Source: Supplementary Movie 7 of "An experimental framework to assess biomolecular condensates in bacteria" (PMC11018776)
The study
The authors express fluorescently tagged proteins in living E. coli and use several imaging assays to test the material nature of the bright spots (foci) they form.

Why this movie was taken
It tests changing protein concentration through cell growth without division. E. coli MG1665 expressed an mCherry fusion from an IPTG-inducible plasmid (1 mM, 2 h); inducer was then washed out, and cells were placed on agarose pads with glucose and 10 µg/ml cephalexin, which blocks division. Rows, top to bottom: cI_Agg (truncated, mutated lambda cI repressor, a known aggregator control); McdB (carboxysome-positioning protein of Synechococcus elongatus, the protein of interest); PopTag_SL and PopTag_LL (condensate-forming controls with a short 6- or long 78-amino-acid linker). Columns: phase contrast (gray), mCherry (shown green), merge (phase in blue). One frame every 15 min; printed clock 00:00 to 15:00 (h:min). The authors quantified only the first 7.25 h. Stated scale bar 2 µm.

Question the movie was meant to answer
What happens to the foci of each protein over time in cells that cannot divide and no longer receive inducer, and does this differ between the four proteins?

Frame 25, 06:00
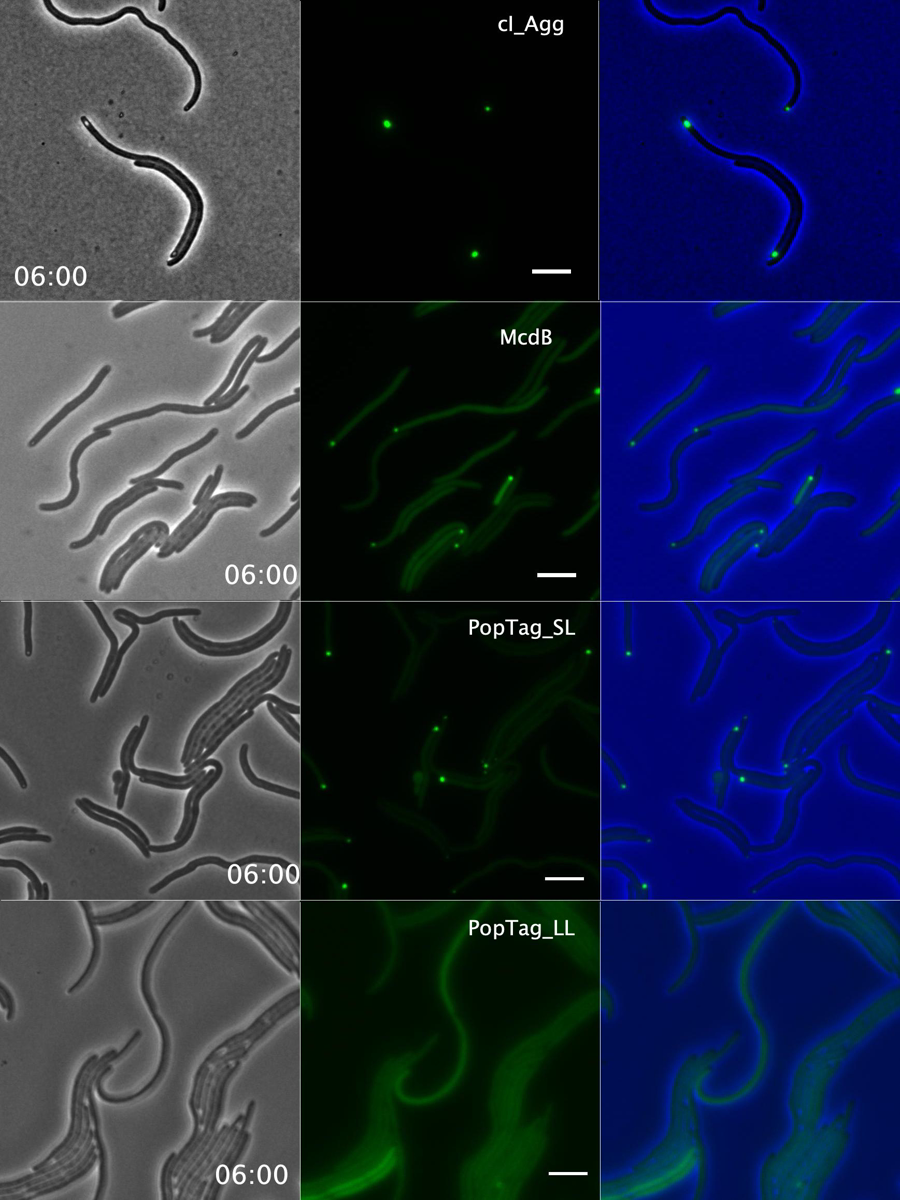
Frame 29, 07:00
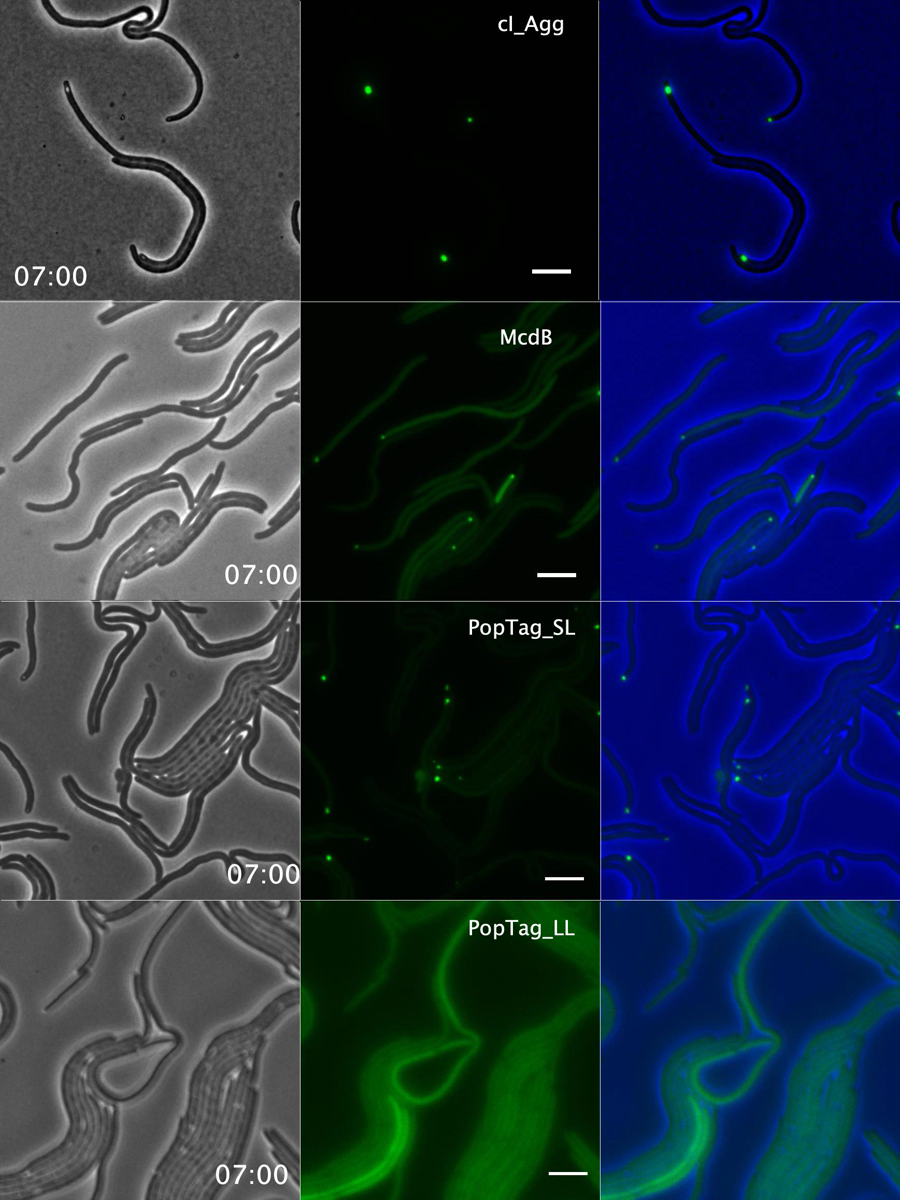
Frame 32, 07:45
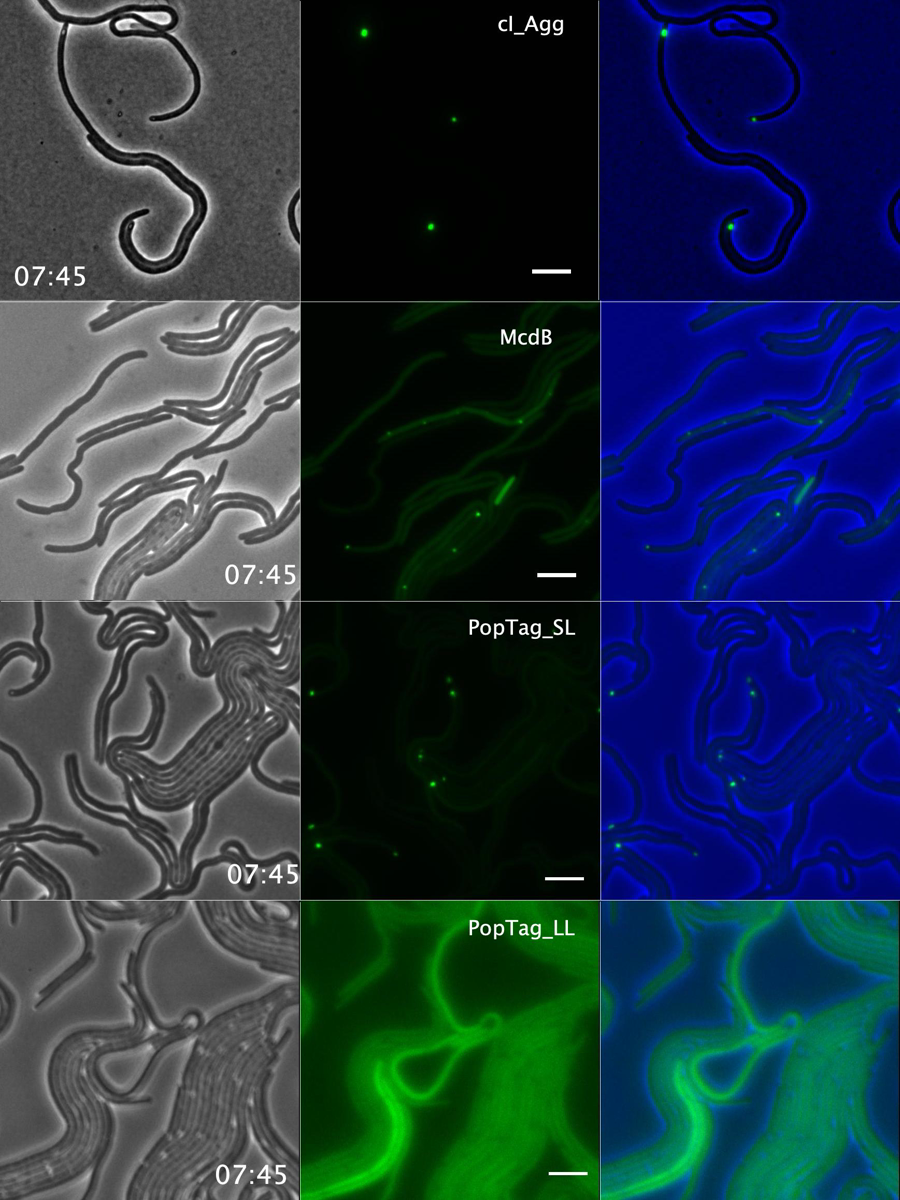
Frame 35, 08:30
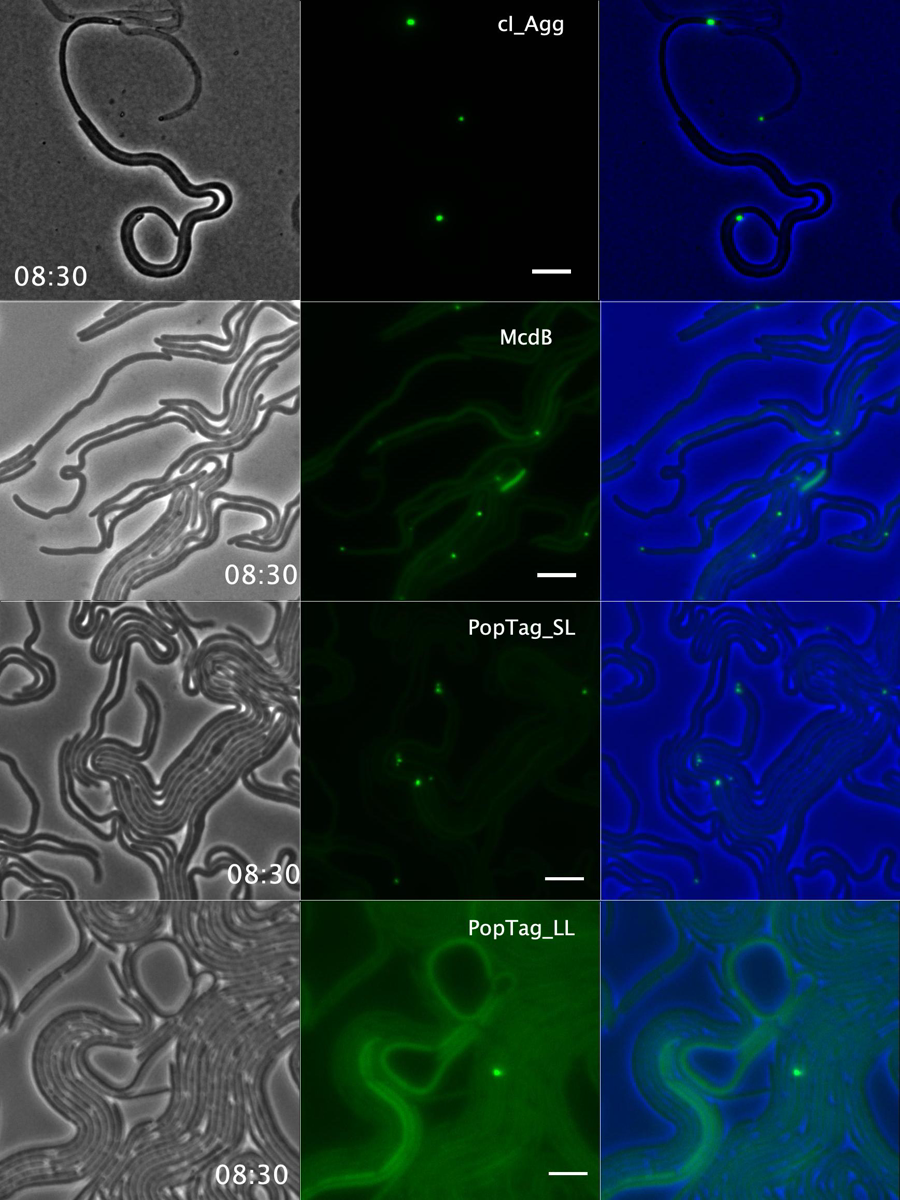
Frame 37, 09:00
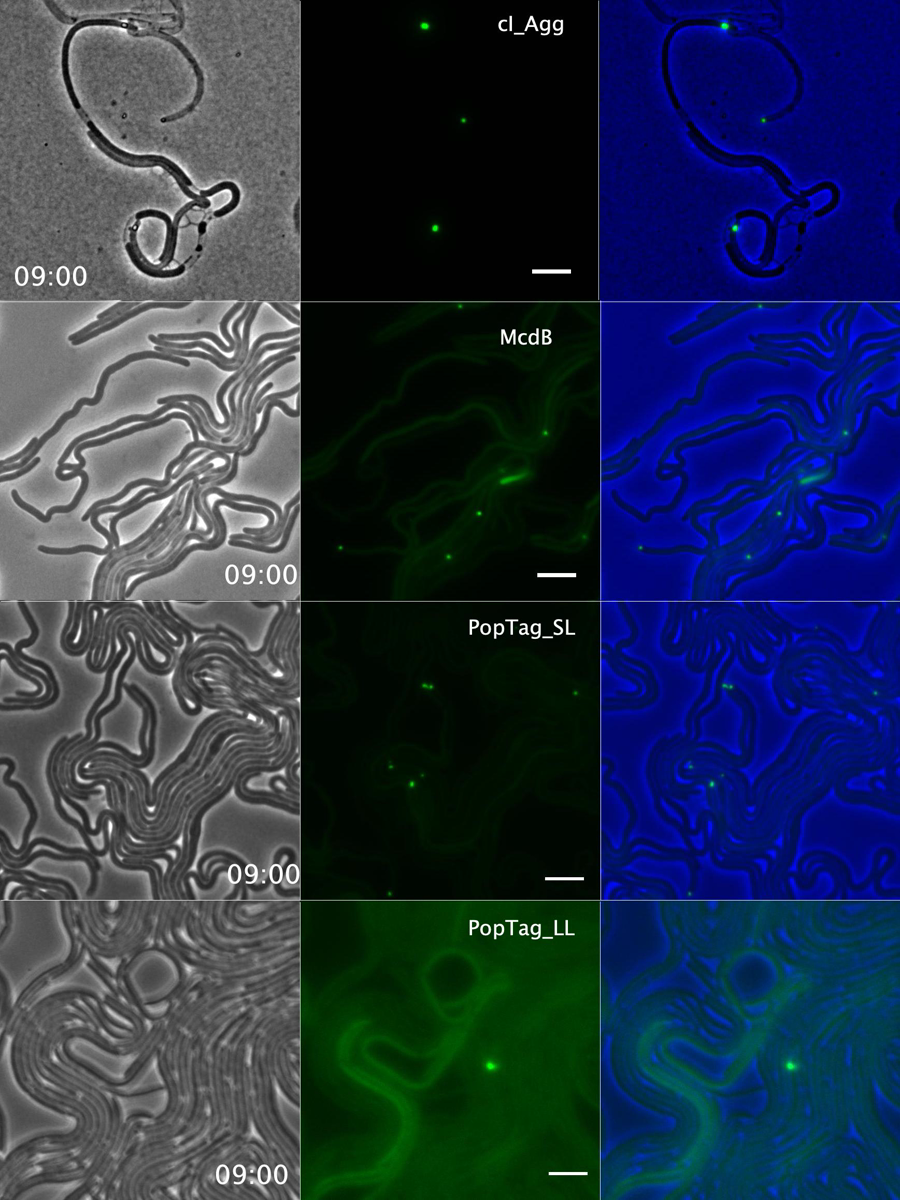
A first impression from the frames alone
McdB appears to dissolve fully and then condense at several sites in one growing filament. Seen: the filament loses its last polar focus by 07:15, is evenly diffuse at 07:15-07:30, shows about five small sharp foci at 07:45 with slightly dimmer cytoplasm, and has fewer at 08:00 as the junction focus strengthens. Known: falling concentration alone should not nucleate condensates, and spaced foci fit sites left free by nucleoids. Inference: a transient drop in McdB solubility (for example pH, temperature or metabolic state), followed by coarsening, would produce this. New non-polar sites would also mean the pole holds foci passively rather than nucleating them. Whole-field defocus is unlikely because the lower-bundle foci stay sharp; tilt of this filament is not excluded.

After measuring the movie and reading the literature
Protein droplets vanish, then reappear inside one bacterium
In one over-long bacterium (one clear case), the last bright protein droplet vanished, and 30 minutes later about five droplets appeared along the cell and thinned to one or two, around an apparent one-hour pause in its lengthening; the cause is untested.

What would decide this, a z-stack, faster frames, a DNA stain or a pH sensor, does not exist for this movie, and the full sequence is seen in one filament. Within those limits the observation holds. A long McdB filament loses its last polar focus by 07:15, shows no spot above ridge texture at 07:15-07:30, and at 07:45 carries five spots along its axis, three strong and two faint. Two remain at 08:00; the junction spot persists while the pole-side one fades. The spots are unclipped and neighbours change smoothly, so gain and splicing are ruled out in this row.

Measurement adds context. The filament lengthened about 11 px per frame until 06:45, hardly until 07:45 (202 to 208 px), then resumed (226, 245, 266 px). An earlier, poorer trace gives a weaker stall. During the pause soluble signal rose from 40.5 to 51.4, also after background subtraction, while the one control filament measured kept elongating and dimming. The first reader assumed falling concentration; here it rose.

The simplest reading is that protein accumulating without elongation supersaturated the cell, condensed at several sites and coarsened. Residual expression after wash-out is acknowledged by the authors. Several results count against it. The polar focus vanished while soluble signal was rising, and foci coexisted with soluble signal anywhere from 53 to 34, so a fixed threshold fails. A neighbouring pair gained a focus at the same frame without such a rise. Total signal stays raised by one measure but nearly returns by frame 35 in another, as bending out of the focal plane might give. Sharp phase tips argue against bending without excluding it. The cause is therefore open; I put the concentration account at about 35%. Nucleoid-gap placement is untested; spacing near 40 px with one wider gap is only suggestive.

Generality is not shown: 0 of 1 comparable movie, sampled at 6 of 61 frames. PopTag_LL shows several spots at 08:00 and one at 08:15, but in a dense bundle whose display shifts.

The paper does not report the event. Its analysis ends at 7.25 h and follows only initial foci; it describes re-formation only after division, the nearest known result I opened. Figure 4d appears to use this filament, with a focus at 6 h and an empty pole at 9 h; Figure S7 shows the two PopTag proteins. What remains new is recondensation at several sites without division, in one cell.

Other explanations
1. Out-of-plane bending: could fake the stall, brighten the projection and hide the polar focus. For: the new near-pole spot is about 8 px from the old one; lengthening after frame 32 is slightly faster; background-subtracted total falls back by frame 35. Against: tips look sharp in phase; four other sites held no foci in the preceding frames; length had not caught up by frame 35. No z-stack. About 25%.
2. Shared trigger near 07:45 (temperature, medium, refocusing) acting on several cells. For: lower-right pair at the same frame, PopTag_LL one frame later. Against: control filament growth unperturbed, most cells unchanged; whether rows were imaged together is unknown; the LL panel changes brightness and shifts at frame 33, so it is poor evidence. About 20%.
3. Cell-specific physiology (pH, energy, crowding) moving solubility both ways, the first reader's idea. Best fits a focus lost at rising concentration; nothing here measures it. About 15%.
4. Spots in overlapping cells: three left sites lie on this filament's axis; the junction spot is less certain. About 5%.
5. Gain changes, clipping or splicing in the McdB row: rejected.

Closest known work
Nearest opened: PMC11018776 (source paper). McdB and PopTag_SL foci re-form after division when a daughter inherits more protein. Same: return of condensates when a threshold is crossed. Left as new: return without division, at several internal sites, in one filament that had lost its focus while soluble signal was rising. PMC10554743 (opened, passages): McdB forms polar foci coexisting with a dilute phase in E. coli as expression rises, and IDR charge tunes solubility; no dissolve-and-return sequence in the passages read. Abstract only: PMC12632510 / PMC13086578 (algal pyrenoid dissolves and reconfigures into several condensates at division); PMC6341109 (regrowth-delay bodies form in non-growing bacteria and dissolve when growth resumes, opposite order); PMC3636022 and PMC5966378 (nucleoid exclusion positions aggregates or complexes). Seven searches returned no paper describing this sequence; that is absence from these searches only.

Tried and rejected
Gain, clipping and splicing in the McdB row: rejected. Field-wide growth arrest: not supported by the one control filament measured. My first statement that the dimming after 07:45 matches dilution alone is withdrawn: the fall from frame 31 to 32 is larger. A lasting step in total protein is withdrawn as evidence because the two intensity measures disagree. Phase paling of the target (0.604 to 0.645) not used: a neighbour's halo confounds it. Frame 36 length discarded (321 against 291). Automatic spots fail in the bright PopTag_LL row. New McdB spots at frames 31 and 35, and the frame 33 linker hit for the lower-right spot, are near panel edges or are the same focus brightening. A check failed on an import.

